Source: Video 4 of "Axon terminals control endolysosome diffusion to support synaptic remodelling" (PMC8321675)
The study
The authors image acidic organelles (endolysosomes) in olfactory sensory neurons of living, anaesthetised, agarose-embedded Xenopus tropicalis tadpoles (zHB9::GFP line, stage 47-50). They track the organelles in axon terminals and in axons, and test how synaptic remodelling affects their mobility.

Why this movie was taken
It is part of the basic description of organelle mobility in untreated tadpoles, and shows an axonal region, the olfactory nerve, for comparison with the terminals in the olfactory bulb. The organelles were labelled with LysoTracker Deep Red placed in the nasal cavities 18-24 h earlier. The file is a single panel in inverted grey: dark spots are LysoTracker signal; the GFP that marks some axons is not evident. It is a time series of a single confocal section, 77 × 102 µm (about 0.13 µm per pixel), 70 frames over 88 s, so about 1.26 s apart (the caption gives 0.9 Hz, about 1.1 s). No clock or scale bar is visible. The paper does not say which end of the frame faces the brain.

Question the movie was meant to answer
How, if at all, do acidic organelles move within the olfactory nerve, in what directions and how fast?

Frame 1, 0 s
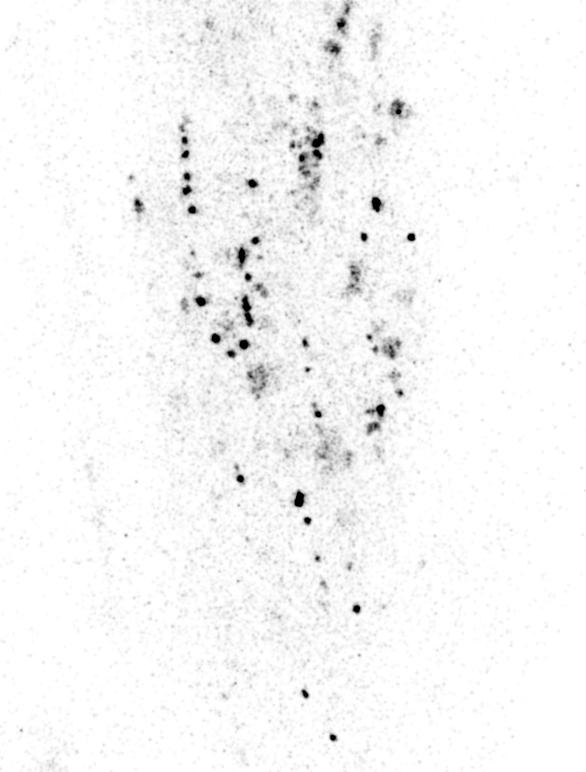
The olfactory nerve carries axons of olfactory sensory neurons from the nose to the olfactory bulb. In vertebrates generally, these axons are very thin, unmyelinated and bundled by ensheathing glia (PMC4974551). Each is a long supply line: proteins and membrane come mostly from the distant cell body, and worn material is largely sent back for degradation. Endolysosomes keep their lumen acidic with a proton-pumping ATPase, and LysoTracker, a weak base, is trapped there, so each dark spot reports an acidic compartment. In other axons, microtubule plus ends point toward the terminal; kinesins carry organelles outward and dynein returns them to the soma. The movie asks whether these organelles travel along the nerve, which way and how fast.

At this moment the nerve holds dozens of discrete acidic organelles, unevenly distributed. Several line up along the nerve's long axis, including a row of about six spaced roughly 1.5–3 µm apart, as expected if they share an axon or a small fascicle. Others are solitary or crowded together; the tight groups could be stalled organelles, overlapping axons or glial lysosomes. Fainter clouds are probably organelles outside the focal plane. A single frame cannot separate moving from parked organelles, and the brainward direction is unknown.

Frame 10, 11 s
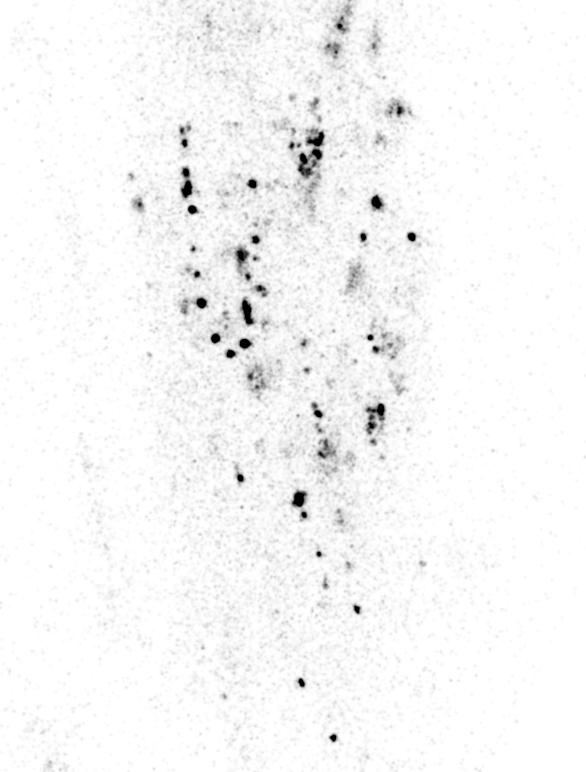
Most acidic organelles stay parked over these 11 s, while a few move along the nerve, and not all the same way. Solitary organelles in several parts of the nerve hold their positions, so the whole tissue has not drifted. In the aligned row, one organelle runs about 2.5 µm toward the sparse part of the nerve within 4 s (around 0.65 µm/s), slips back nearly 1 µm, then starts forward again. An isolated organelle in the sparse part does the opposite: it barely moves for about 8 s, then advances roughly 1.3 µm toward the crowded region in about 3 s (around 0.4 µm/s). Pauses broken by axial runs favour motor-driven transport on microtubules over diffusion. Both directions are in use, but without knowing where the brain lies neither can be assigned to kinesin or dynein. Another organelle creeps less than 1 µm toward a larger, nearly still neighbour.

Ahead of the running organelle in the row, another closes on the next within 3 s and they stay overlapped, while the organelle at that end of the row does not move. This fits a shared axon or fascicle. The overlap could be contact, queuing behind a stalled organelle or overlying axons; fusion cannot be resolved.

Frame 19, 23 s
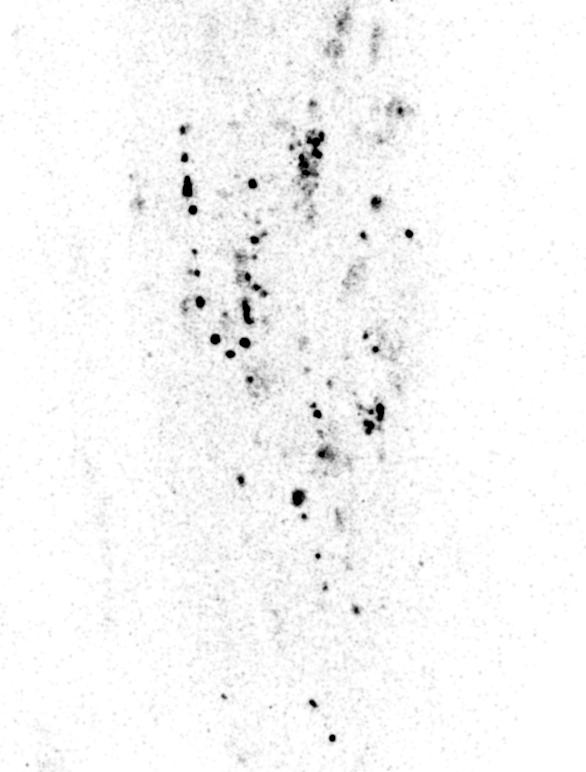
A single acidic organelle now reverses along the nerve, although most others stay parked. The isolated organelle in the sparse part, which had just advanced toward the crowded region, rests until about 16 s. It then travels just over 3 µm back the other way, passing its starting point. It peaks near 0.9 µm/s around 18–20 s, then slows and stops, while its nearest neighbour does not move, so tissue drift is not the cause. One organelle running both ways within 15 s fits opposing motors carried together, as kinesin and dynein on one vesicle can produce runs, pauses and reversals by themselves (PMC10662051). Which direction leads to the brain remains unknown.

In the aligned row, the organelle that had run and slipped back closes the last 1 µm onto a larger, still organelle by about 15 s and remains overlapped with it. After 20 s another leaves its neighbour and moves about 2 µm the same way, stopping short of that pair. This supports a shared track with a stalled organelle ahead, perhaps causing queuing; contact or fusion remains unresolved.

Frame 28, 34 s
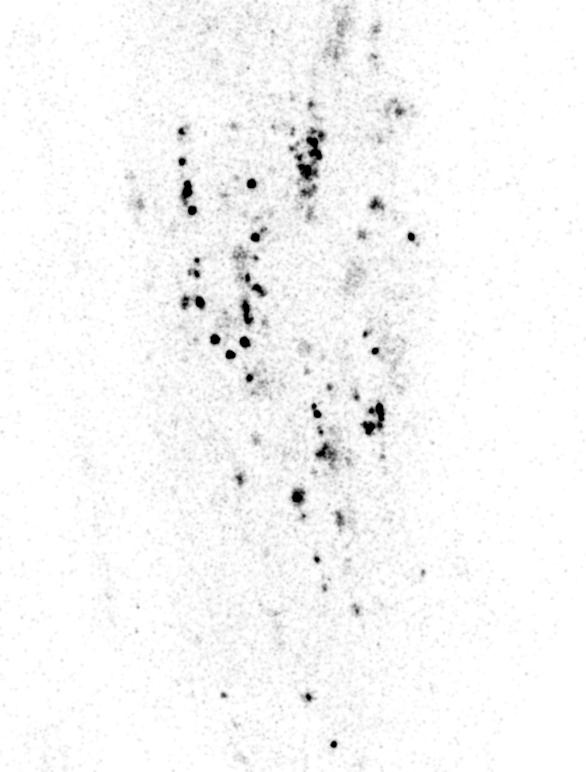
The acidic organelles continue stop-and-go transport in both directions, with most still parked. In the sparse part of the nerve, the neighbour that had not moved until now steps about 0.8 µm away from the crowded region between 25 and 28 s, then halts. The isolated organelle that had just reversed pauses until about 31 s, then reverses again, covering about 1 µm toward the crowded region within 2–3 s. A third organelle beside them stays put, so the tissue has not shifted. At the nerve's edge, an organelle parked since the start sets off at about 31 s, moving just over 1 µm away from the crowded region. Opposite movements at the same moment mean that each organelle is moved independently.

In the aligned row, the organelle that stopped short of the overlapping pair advances about 1 µm more by 28 s, then backs off by roughly half that. In other systems such reversals occur when dynein and kinesin are bound to one organelle, though slackening of a tether or rebound off an obstacle would look similar here. It weakens one-way queuing as the full explanation. Farther along, a small organelle creeps about 1 µm toward its neighbours at only 0.1–0.2 µm/s, probably from brief motor engagements or crowding.

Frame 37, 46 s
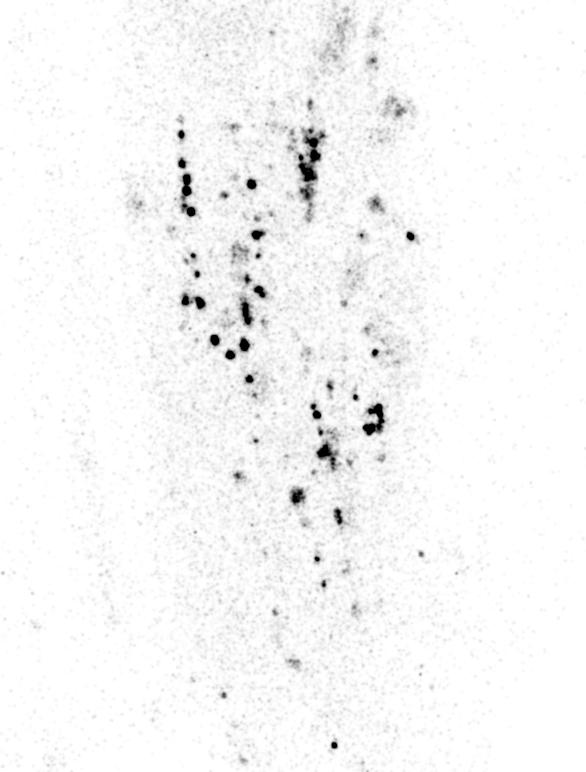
The nerve carries longer runs of acidic organelles now, in both directions, although most still stay parked. In the sparse part, the isolated organelle that keeps stopping and reversing travels almost 5 µm toward the crowded region, at about 0.4 µm/s. Its signal weakens on the way, probably as its axon leaves the focal plane. The organelle at the nerve's edge continues away from the crowded region until about 37 s, then turns without a clear pause and covers about 3 µm the other way, also near 0.4 µm/s. Nearby organelles stay still. In the crowded region, a small organelle leaves a diffuse cloud at about 38 s and runs roughly 3.3 µm toward the sparse part by 43 s (about 0.65 µm/s), then slows. These sustained runs strengthen the case for motor-driven transport and make bidirectional traffic clear. The turn without a rest suggests that opposing motors stay on the organelle and take over from each other.

In the aligned row, the overlapping pair resolves into two organelles about 1.5 µm apart by 46 s. That makes lasting full fusion unlikely and favours transient contact, queuing or overlying axons; a brief "kiss-and-run" exchange of contents, known from other cells (PMC5026700), would go unseen here.

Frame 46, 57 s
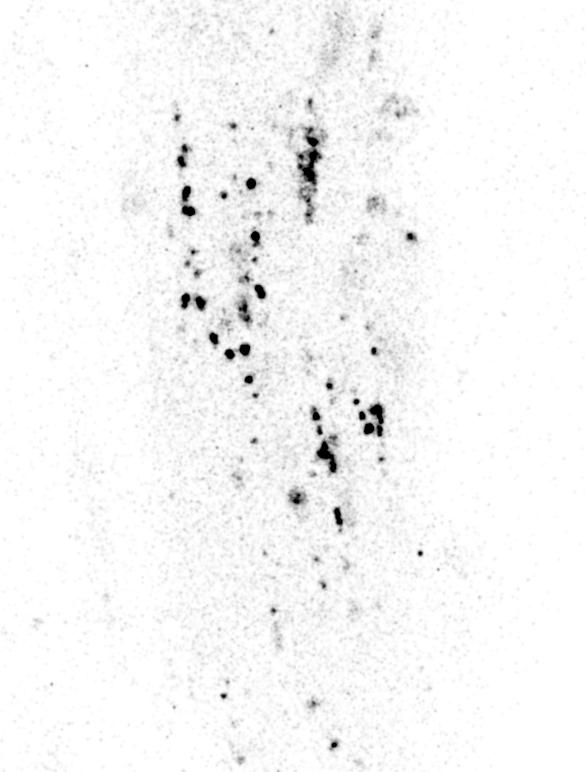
The isolated acidic organelle in the sparse part reverses yet again and runs back over its own path. After turning at about 47 s it travels roughly 6 µm away from the crowded region by 53 s, near 1 µm/s, and nearly halts within about 0.3 µm of the place where it had rested at 23–30 s, while a nearby organelle stays put. Retracing the same line suggests that it is confined to one axon. The repeated stop could mark a local tether or microtubule obstacle, or be chance. The return run is about twice as fast as the outward one, which may reflect different motors.

In the aligned row, at least two organelles leave the overlapping group, so it held more than a pair. The first sets off at about 49 s and draws level with a nearly still organelle by 53 s; a smaller one follows. By 57 s one organelle lies beyond the still one, more than 4 µm from where the first began. When level, the two sit about 0.8 µm apart sideways. Since olfactory axons are typically only about 0.2 µm thick, they probably lie in neighbouring axons of one fascicle, which weakens the earlier shared-track and queuing reading; an exchange of identities remains possible. The row's end organelle also moves about 2 µm the same way, mostly after 54 s. Most organelles remain parked, so motors seem to engage each one only intermittently.

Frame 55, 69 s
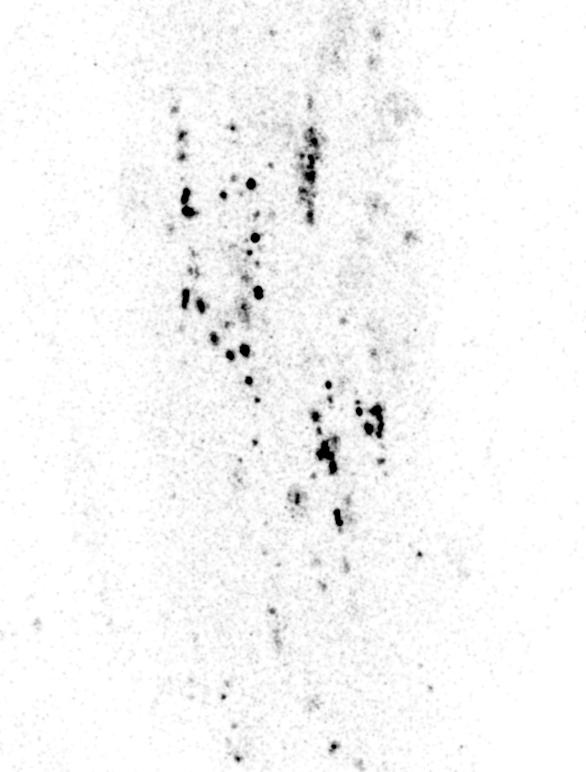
Transport is sparser in this interval: one organelle finishes its run and most others stay parked. In the aligned row, the organelle that had apparently passed its nearly still neighbour keeps going the same way, about 1.5 µm by 61 s (roughly 0.4 µm/s), then nearly halts about 3 µm beyond it. The widening gap makes a genuine pass more likely, though it still cannot exclude swapped identities. The stop suggests that motors detached or the organelle became tethered. The row's end organelle advances about 1 µm more.

Near the crowded clusters, a faint streak extends from a stationary organelle at 65–66 s, and by 69 s a small spot lies about 2 µm away along the nerve. A small organelle probably moved out from behind the larger one; lysosomes in other cells also shed tubules, but that cannot be resolved here.

Two solitary organelles across the nerve fade without moving along it, probably by leaving the focal plane; loss of acidity is possible.

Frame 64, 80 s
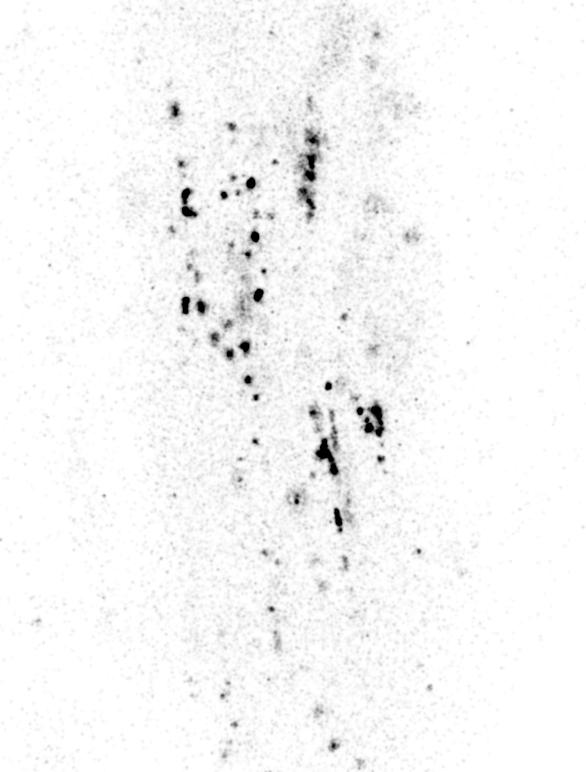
The nerve's acidic organelles remain mostly parked, but one makes one of the fastest runs so far. It is the organelle in the aligned row that had apparently passed its neighbour. It holds still until about 73 s, then resumes the same way, covering roughly 3 µm away from the sparse part by 77 s (about 1 µm/s at its peak). It stops against the fainter organelle at the end of the row and stays overlapped with it at 80 s. The neighbour it had passed barely shifts the other way, so the axons are not sliding together. Sudden re-engagement of microtubule motors after a rest fits best; overlap again does not show fusion.

Near the cluster, the small spot that had appeared beside a stationary organelle jumps about 1.5 µm farther toward the sparse part at 71–72 s, then stops. In line with it, a faint, thin streak about 4 µm long appears along the nerve by about 74 s and persists to 80 s. Blur from one moving organelle would not last that long. This may be several small organelles in file, which the arrival of the spot on the same line supports, or a tubular endolysosome; the resolution cannot decide.

Elsewhere, an organelle dims gradually in place, through focus loss or reduced acidity.

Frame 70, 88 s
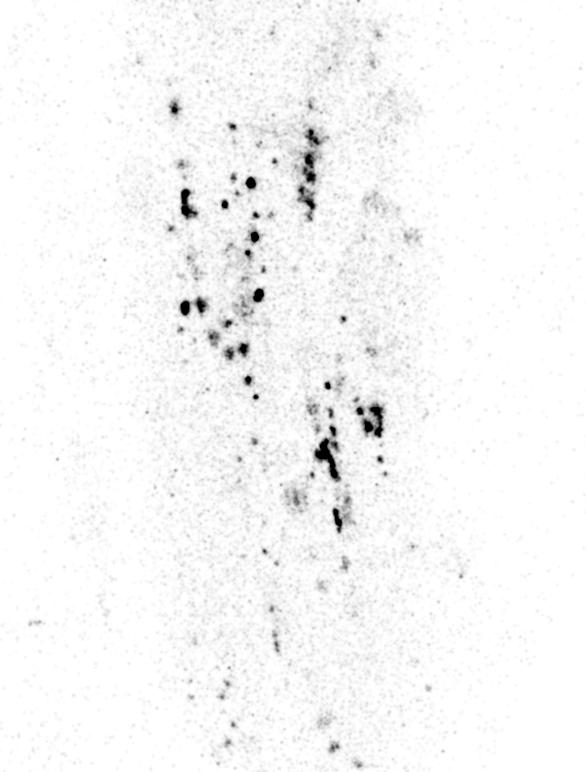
Transport is slow in these last 8 s, and most acidic organelles stay parked. In the crowded region, a solitary organelle holds still until about 82 s, then creeps about 1 µm along the nerve toward the sparse part by 87 s (roughly 0.2–0.3 µm/s), while its brighter neighbours do not move. The isolated organelle in the sparse part, now dim, resumes moving away from the crowded region at a similar pace, just over 1 µm. Beside the aligned row's far side, a small organelle creeps about 1 µm the opposite way by about 84 s, so tissue shift is not the cause. Brief motor engagement or drag on the organelle could explain such slow steps.

The faint streak in the cluster breaks up into separate spots in a line from about 83 s. This favours small organelles in file within one axon or fascicle, although a tubule dividing into vesicles would look similar.

Over the whole movie, the nerve's acidic organelles mostly rest and occasionally run along its axis in both directions, at about 0.4–1 µm/s, and single organelles reverse repeatedly. That fits intermittent kinesin and dynein transport in axons, but the movie cannot assign either direction to the brain or the nose.

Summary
The olfactory nerve links sensory neuron cell bodies in the nose to the olfactory bulb. Its axons carry acidic organelles, presumably along microtubules. In other axons, kinesins move such organelles outward and dynein moves them back, with long pauses when motors disengage or tethers hold.

Here most LysoTracker-labelled organelles stayed parked, several for all 88 s, while a minority moved along the nerve in stop-and-go runs. The clearest case is one isolated organelle in the sparse part that shuttled: toward the crowded region by 11 s, back at 16–23 s, forward about 6 µm at 31–47 s, and back about 6 µm at 47–53 s to its earlier resting place. It retraced one line and gained little net distance. A second organelle, at the nerve's edge, moved away from 31 s and turned at 37 s. In the aligned row, one organelle ran about 2.5 µm within 4 s of the start; organelles closed up by 23 s and separated by 46 s, and one apparently passed another by 57 s. That same organelle then ran about 3 µm farther at 73–77 s.

Some organelles blurred in place while others sharpened, so the focal plane probably shifted slowly through the nerve. This makes loss of acidity a weaker explanation for fading, and means appearance or disappearance alone does not show transport.

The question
The movie answers it partly. Acidic organelles clearly move along the nerve's axis, in both directions, intermittently. Both directions are used by different organelles at the same time (38–43 s) and by single organelles in turn. Running speeds are about 0.4–1 µm/s, with slower creeps of 0.1–0.3 µm/s. The caption's frame interval would raise these by about 15%. Parked neighbours rule out tissue drift along the nerve as the cause.

Without knowing which end faces the brain, neither direction can be called anterograde or retrograde. A single focal plane and roughly one frame per second also miss runs that leave focus, blur identities and prevent a reliable mobile fraction.

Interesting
1. One organelle in the sparse part reversed at least three times and stopped twice within about 0.3 µm of the same place (23–30 and 54–62 s). Opposing motors on one organelle could alternate, and a local tether or obstacle could set the stopping place. The reversals are nearly certain because it can be followed through every frame; the stopping site could be chance. Imaging labelled dynein and kinesin adaptors on single organelles, or inhibiting dynein, would test the first idea; longer recordings with labelled microtubules would test the second.

2. Organelles in the aligned row overlap, separate (46 s) and apparently pass (53–57 s), at least two leaving the same overlapping group. This could be transient contact with exchange of contents, or traffic in adjacent axons. Separation is fairly certain; passing is moderately so because identities could swap. Single-axon labelling with faster volumetric imaging would test passing, and photoactivating a lumenal cargo in one organelle would test exchange.

3. A thin streak about 4 µm long, seen by 74 s, resolves into spots from about 83 s, and a small spot had moved onto the same line by 72 s. It could be small organelles in file, which the spot supports, or a tubule dividing, perhaps recycling membrane. Confidence in a tubule is low. Super-resolution imaging of a LAMP1 fusion in sparse neurons, or correlative electron microscopy, could decide.

